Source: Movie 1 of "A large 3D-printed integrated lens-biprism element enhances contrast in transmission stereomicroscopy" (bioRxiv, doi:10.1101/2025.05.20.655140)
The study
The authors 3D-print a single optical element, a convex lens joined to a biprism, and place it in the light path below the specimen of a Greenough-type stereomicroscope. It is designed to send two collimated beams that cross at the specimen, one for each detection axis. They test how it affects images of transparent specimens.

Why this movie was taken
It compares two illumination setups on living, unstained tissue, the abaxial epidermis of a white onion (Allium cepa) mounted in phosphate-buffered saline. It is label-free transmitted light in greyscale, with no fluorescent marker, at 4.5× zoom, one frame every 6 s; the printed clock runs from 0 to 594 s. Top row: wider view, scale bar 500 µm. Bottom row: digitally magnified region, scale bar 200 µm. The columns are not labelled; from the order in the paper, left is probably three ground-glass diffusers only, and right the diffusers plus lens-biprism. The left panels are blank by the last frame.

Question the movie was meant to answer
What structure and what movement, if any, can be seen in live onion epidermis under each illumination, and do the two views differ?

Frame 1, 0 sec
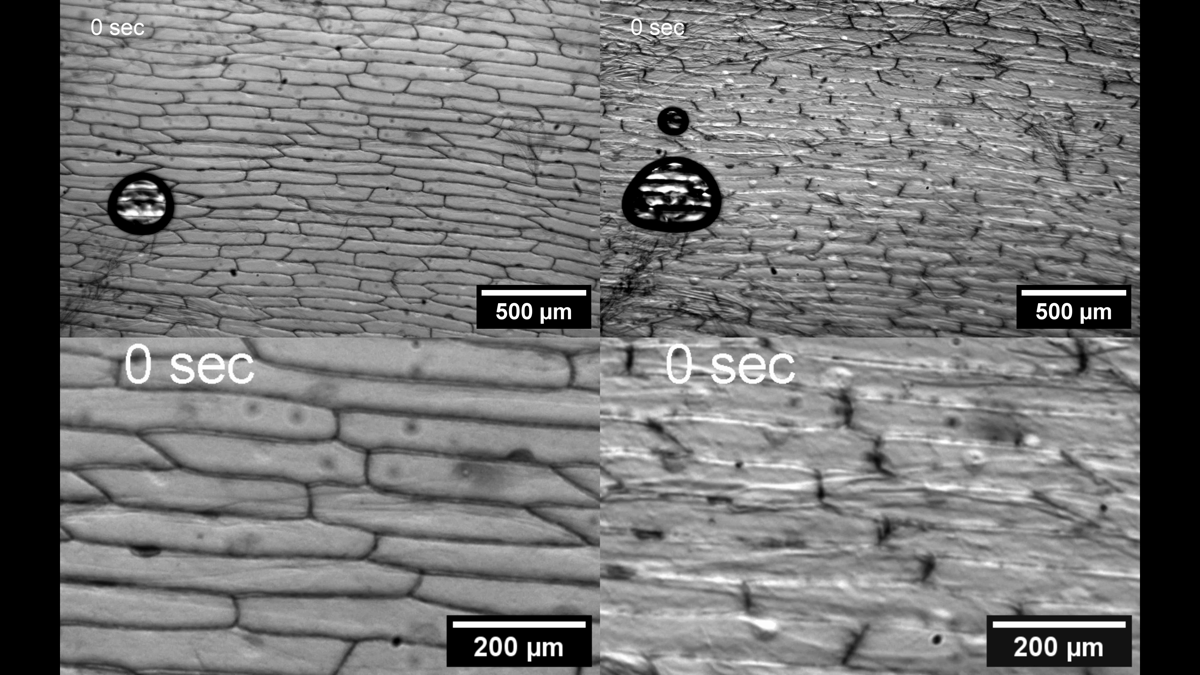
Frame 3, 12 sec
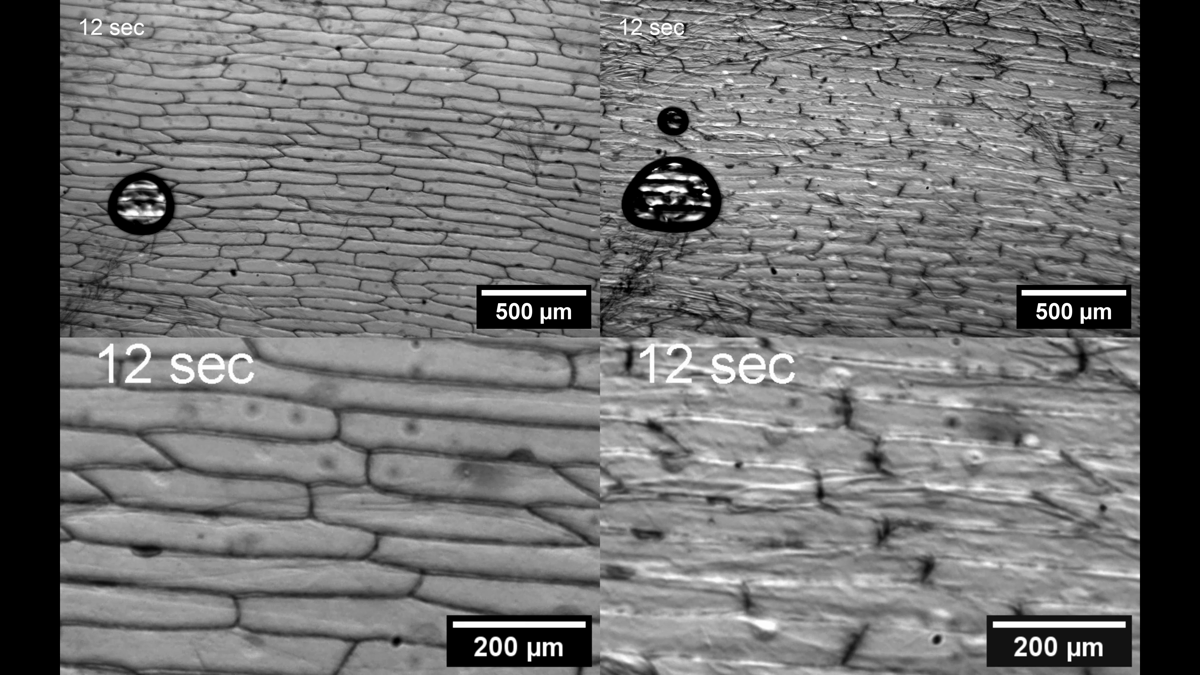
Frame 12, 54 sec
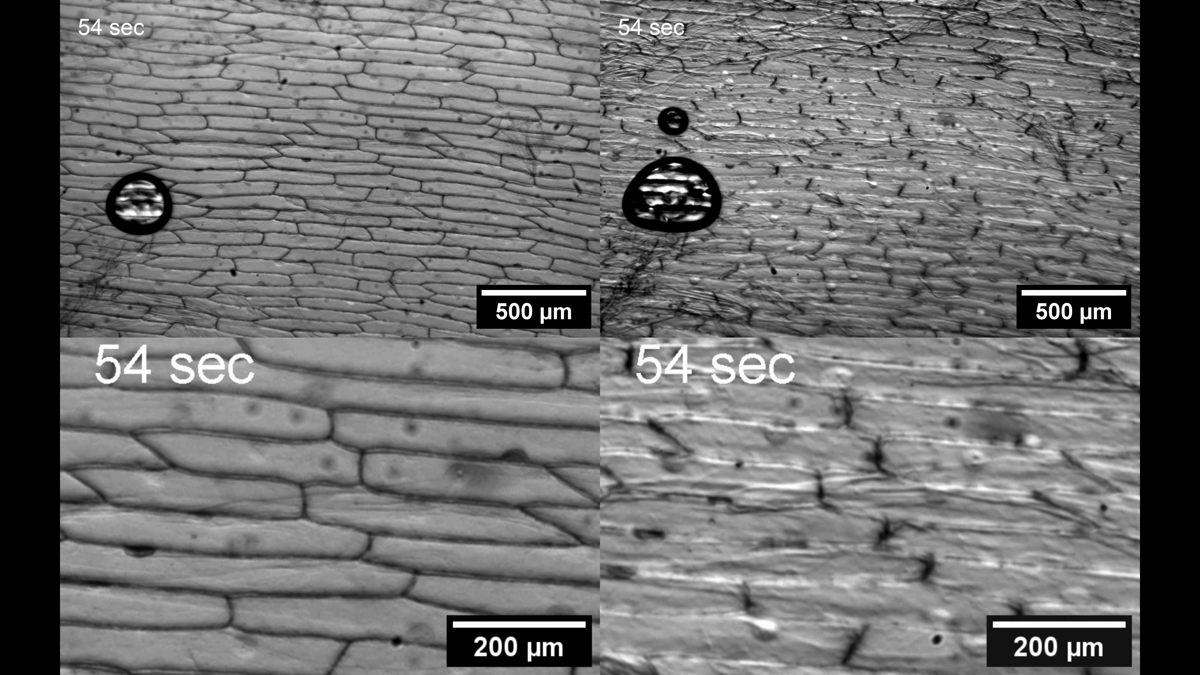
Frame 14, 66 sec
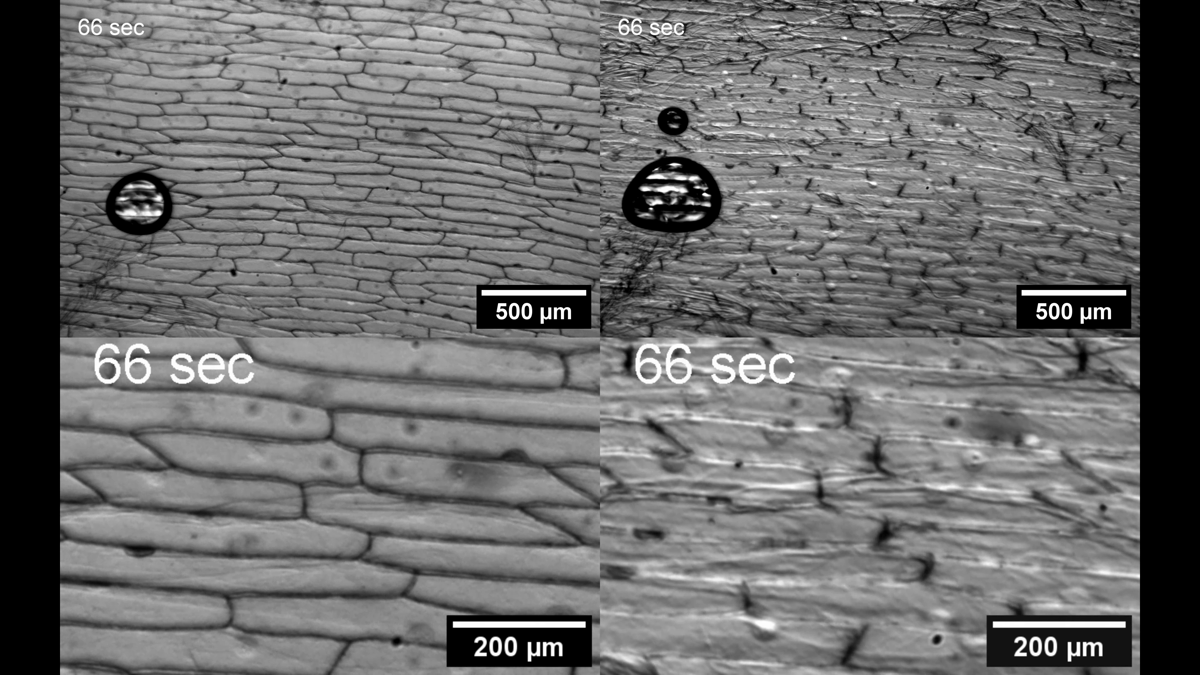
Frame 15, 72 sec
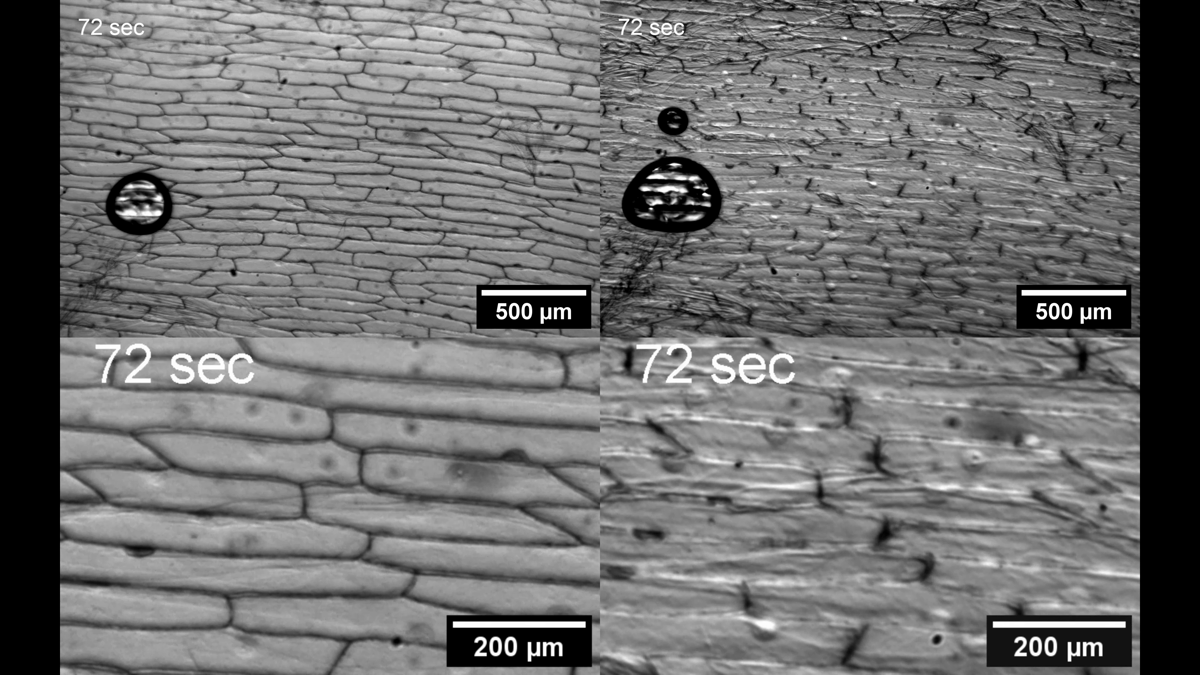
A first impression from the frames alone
Label-free two-way transport along opposite walls of single cells, clear under the lens-biprism and almost hidden under the diffusers. Seen: dark and bright features move steadily in opposite directions on the two sides of at least three cells, at about 0.3-0.6 µm/s early (my notes), while end walls and side walls stay put. The diffuser view shows mainly wall outlines and nearly empty interiors. Established: plant cytoplasm streams along actin with myosin. Inference: refractive-index gradients in the cortical cytoplasm become visible with directional light, so a low-power stereomicroscope can follow streaming in many unstained cells at once. The two recordings are probably separate, so contrast and true activity are not fully separated.

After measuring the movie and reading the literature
Onion cell streaming fades during the recording
Under the new light source, material moves along the walls of onion skin cells, clearly in opposite directions on the two walls in only 2 of 9 cells tested, and this movement fades across about half of the field during the clip, so the stillness of the other clip, probably recorded later, cannot be put down to the lighting alone.

First, what was not or could not be tested: there is no inhibitor, killed tissue or alternating illumination, and one specimen only. The claim of opposite flow is narrower than stated: with both walls required to pass, 2 of 9 cells show it, none shows same-way flow and 7 are unresolved. Wall-centred lines over the whole clip added two opposite pairs and one same-way cell.

Movement itself is real. In the biprism panel, change between frames follows side walls and cell ends, and direction maps far exceed a shuffled null. Clean fits give about 0.4-0.5 um/s. Plant cytoplasm is carried along actin by myosin (established), so streaming is the best explanation; fluid along the walls, which the authors also mention, is not excluded.

The comparison between lights is confounded. In the wide biprism view, 80 of 170 tissue blocks end below 0.55 of their early activity, while 51 rise and 39 lie between. The loss begins at upper right at about 160-200 s and reaches its limit at 400-540 s, roughly 3.5 um/s; a plane explains 61% of the variance. Upper right ends at the level of the diffuser clip. Raw static contrast there stays level and the tissue hardly moves, so focus and drift are poor explanations. Fading time steps at the end wall in 2 of 3 rows tested.

The bubbles date the clips. Both shrink under the biprism; the diffuser clip starts with the small one gone and the large one much smaller. It was very probably recorded later. Figure 4a still has the small bubble, so it does not match the posted diffuser panel. How much tissue had stopped by then is not seen, since half the field was still moving when the biprism clip ended.

The diffuser clip keeps a faint direction pattern resembling that of the biprism (r 0.53; nulls up to 0.24), though the best alignment differs from the end walls by about 10 px. Figure 4 stills show that the biprism does add contrast. Light and cell state cannot be separated here.

The preprint already reports streaming under the biprism, and PMC6963288 maps label-free streaming in many onion cells. What remains new is the direction count, the spreading fade and the probable recording order. Its cause is untested: PBS, low oxygen, heat, drying or wounding. Decisive tests are alternating lights on the same cells, reversed order, an actin or myosin inhibitor and a different mounting medium.

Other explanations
1. Optics alone explains the difference (about 25%). For: relief appears only with the biprism in Figure 4, and half the field was still moving when that clip ended. Against: the same optics lose motion in 80 of 170 blocks.
2. Fluid in the apoplast or a surface film (about 15%), also named by the authors. For: motion hugs walls; PBS mount with shrinking bubbles; a spreading fade is what a draining film might give. Against: opposite flows in 2 of 9 cells; a step in fading time at the end wall in 2 of 3 rows (row 1, 591 to 369 s; row 4, 591 to 465 s), with no clean step in row 2.
3. Drift, focus, lamp flicker or compression (under 5%). Against: shuffling null, stable registration, level raw contrast.
Cause of the fading, untested: PBS (osmotic or ionic), low oxygen under the coverslip, lamp heat, drying, or a wound signal. A mounting effect spreading from one side is my favourite (about 65%, inference); a cell-to-cell signal about 10%.

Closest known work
Source preprint 10.1101/2025.05.20.655140 (opened): same movie and same claim that the biprism shows streaming. Left as new: the direction count (2 of 9), a speed, the fading and the probable recording order.
PMC6963288 (passages opened), nearest independent paper: transmitted-light, label-free activity map of streaming in many onion epidermal cells (40 images in 2 min divided by their average), with streaming called an indicator of cell health. Same readout and tissue; the passages do not describe a stereomicroscope, opposite wall flows or spreading loss.
PMC10239806 (passages opened): review; holography of onion cells losing volume over time, likely by water loss; a lead for the cause only.
PMC4591342 (passages opened): myosin-driven organelle speeds in tobacco.
PMC12329210 (passages opened): streaming review; nothing relevant in the passages returned.
PMC13596920 (abstract only) and PMC9586480 (abstract only): leads only.

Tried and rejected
Lag-1 block matching was dominated by zero shift. Structure-tensor speeds (median 0.14 um/s) are biased low and not used. Structural correlation of the two panels failed (r 0.15). The first coherence match included an early stage jump in the diffuser clip and was repeated. The first fading map was inflated by brightness jumps and redone. The 500 um bar readings in checks caught text or gave a wrong block size; a check replaces them. The static contrast in a check used frames already scaled for contrast, so it was repeated unscaled. My earlier claim of two to three opposite-flow cells rested on chosen lines; the nine-cell test replaces it. My earlier statement that cells stop minutes apart across an end wall used broad strips (where one pair was mixed); finer bins support it in 2 of 3 rows. Searches gave no direct precedent.

